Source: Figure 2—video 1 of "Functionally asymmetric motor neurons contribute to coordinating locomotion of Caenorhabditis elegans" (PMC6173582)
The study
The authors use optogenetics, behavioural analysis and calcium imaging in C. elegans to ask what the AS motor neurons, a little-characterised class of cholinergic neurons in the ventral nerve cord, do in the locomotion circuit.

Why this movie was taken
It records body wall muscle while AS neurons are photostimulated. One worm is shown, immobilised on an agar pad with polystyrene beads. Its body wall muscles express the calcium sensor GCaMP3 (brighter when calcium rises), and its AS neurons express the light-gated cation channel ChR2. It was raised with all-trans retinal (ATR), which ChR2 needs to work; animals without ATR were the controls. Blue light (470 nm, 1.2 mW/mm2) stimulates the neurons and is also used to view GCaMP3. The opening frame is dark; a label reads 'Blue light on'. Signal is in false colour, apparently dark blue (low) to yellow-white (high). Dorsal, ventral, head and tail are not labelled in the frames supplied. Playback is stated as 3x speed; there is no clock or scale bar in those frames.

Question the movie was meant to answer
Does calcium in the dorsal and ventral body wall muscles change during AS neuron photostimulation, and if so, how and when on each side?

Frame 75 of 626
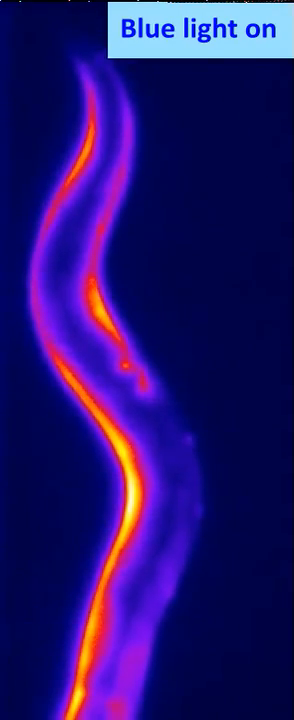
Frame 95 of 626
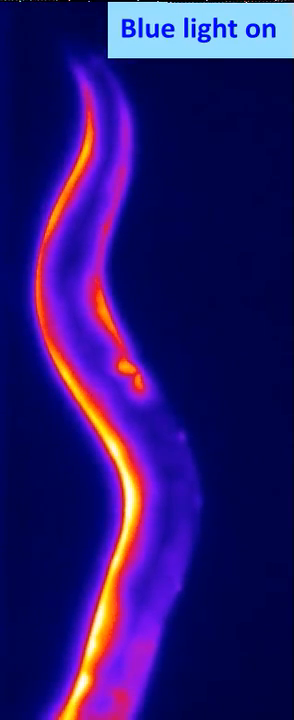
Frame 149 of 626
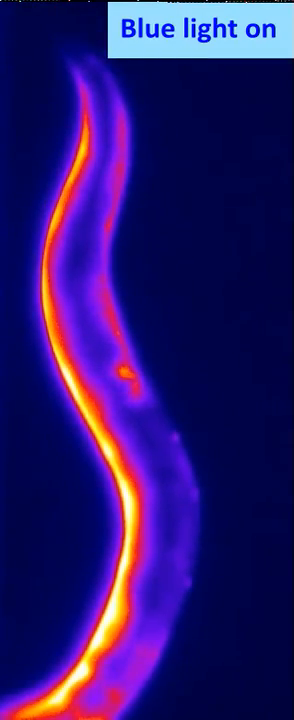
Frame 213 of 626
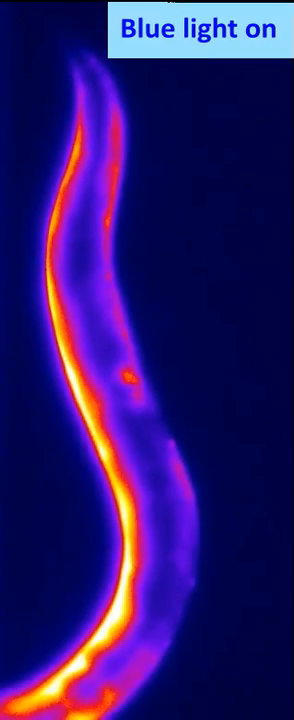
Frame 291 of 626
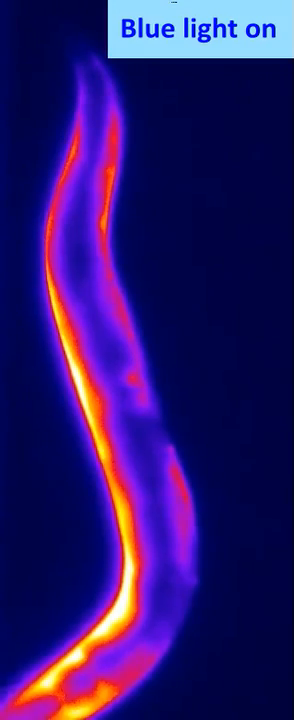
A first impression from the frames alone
The two putative vulval muscle events occur near the same (ventral) phase of the slow body rhythm. Frames: both spots brighten at about frames 75 to 120 and again from about frame 511. Each time the adjoining ventral stretch is bright or has just been bright (strong at 49 to 90, very strong at 518 to 571). The spots stay weak between these events, when that stretch is mostly dim or only recovering. Established: vulval muscle activity in C. elegans has been linked to locomotor phase, and vulval muscles receive cholinergic and other ventral cord input. Inference: tonic AS drive may leave a slow shared ventral rhythm that gates the egg-laying muscles, instead of exciting them directly. With only two events, chance alignment is quite possible.

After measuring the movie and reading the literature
Egg-laying muscle flashes begin near ventral muscle activity
In one worm, two spots that are probably egg-laying muscles flash twice, both times starting while nearby belly-side muscle is bright, but the two flashes then run differently against that muscle, so a shared slow rhythm is not shown.

What cannot be tested comes first. The claim needs recordings without ATR, many worms, a vulva-specific sensor and silenced neurons. None is among the supplied movies, so whether AS neurons cause anything here is open. The evidence is one worm and two events.

Both events are seen clearly. Two mid-body ventral spots pass half-rise at frames 79-87 and again at 515-521, without saturating, and both events remain after local background is removed. They form two wedges meeting at a point, like the GFP-marked vulval muscles in another movie of the paper. I infer that they are vulval muscles. The GCaMP array is extrachromosomal, so mosaic body-wall cells are a minor alternative. I dropped spot shortening as evidence, because the spots stay close together at frame 291 when they are dim.

The shared phase is partly there. In 2 of 2 events the onset falls when the adjacent ventral muscle is bright, at its 73rd and 79th percentile. Sliding the two onsets through the record matches this in 1.8-4.9% of positions for strips near the spots, but in 26% for a farther strip. This favours the reader's observation, though the strips were chosen afterwards and the muscle makes only one bright-dim-bright swing. Spot B also correlates fairly well with the nearest strip (0.70) and spot A with posterior ventral muscle (0.69), matched by 12% and 7% of shifts.

After onset the events differ. The ventral strip falls from 144 to 93 during the first and rises from 173 to 191 during the second. Spot A has a second hump when the strip is near its dimmest, and spot B returns towards rest while the strip is brightest. Opposite dorsal muscle rises in the first event and falls in the second. No rhythm can be established from one swing, and event 1 is confounded with light onset.

The paper's Figure 2BII shows an unlabelled red spot pair at this position in the ATR+ worm, but no vulval muscle trace or phase was found in the text and figures searched.

The underlying relation is known. Collins and colleagues reported vulval muscle twitches phased with body bends as adjacent ventral muscle contracts, and attributed them to VB6/VA7 input to vm1. A loose onset bias is what that predicts. Only persistence of that bias in an immobilised, AS-stimulated worm would be new, and two events cannot establish it.

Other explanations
1. AS drive leaves a slow ventral rhythm that gates the vulval muscles (the reader's idea), about 15%. For: both onsets at high Vadj, pair-shift 1.8-4.9% for near strips. Against: only one swing of Vadj, opposite Vadj slopes in the two events, A's hump near the trough, B's decay at maximal Vadj. Permissive gating of onset alone is not excluded; AS dependence is untested.

2. Event 1 is evoked by blue-light onset (directly or via AS) and event 2 is spontaneous, about 15%. For: B reaches half-rise at f79, 32 frames after the light label is visible (f47). Against: one trial, no no-ATR movie.

3. Artefact of display scaling, scatter or focus, under 5%. Against: both events remain after local background subtraction and rise while the ventral strip (event 1) or dorsal muscle (event 2) falls.

4. Spots are mosaic body-wall cells, about 12% (overlaps with the identity estimate, not exclusive of 1 or 2). For: extrachromosomal array. Against: paired wedge shape.

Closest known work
PMC5142809 (Collins et al. 2016; passages opened) is the nearest. Same: vulval muscle twitches are phased with body bends, occur as adjacent ventral muscle contracts, and are attributed to VB6/VA7 input to vm1; it cites Collins & Koelle 2013 for earlier phasing. Different: freely moving animals, many events, ratiometric imaging, no AS stimulation. What is left as new: only that the onset bias may appear in an immobilised worm under AS stimulation, from 2 events.

PMC12633729 (keyword passages opened): no phase relation to body wall muscle in the passages returned. PMC6363226 and PMC7341117: seen only as search openings, not opened.

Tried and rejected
Spot shortening as evidence of contraction at each event was withdrawn: the A-B distance falls 31 to 18 px by f125 and 25 to 21.5 px at f521, but is still 22 px at f291 when both spots are dim, so it partly follows posture; positions were also interpolated from picked peaks. Local bend angle was rejected because the outline fit jumps by 10-20 degrees. Early automatic steepest-rise picked up the light ramp at f57, replaced by half-rise times. The first trace script returned no output. Other movies were rejected as tests: neurons or constant GFP. Real time was not used: the caption (3x, 75 f/s) and Methods (20 fps) disagree.

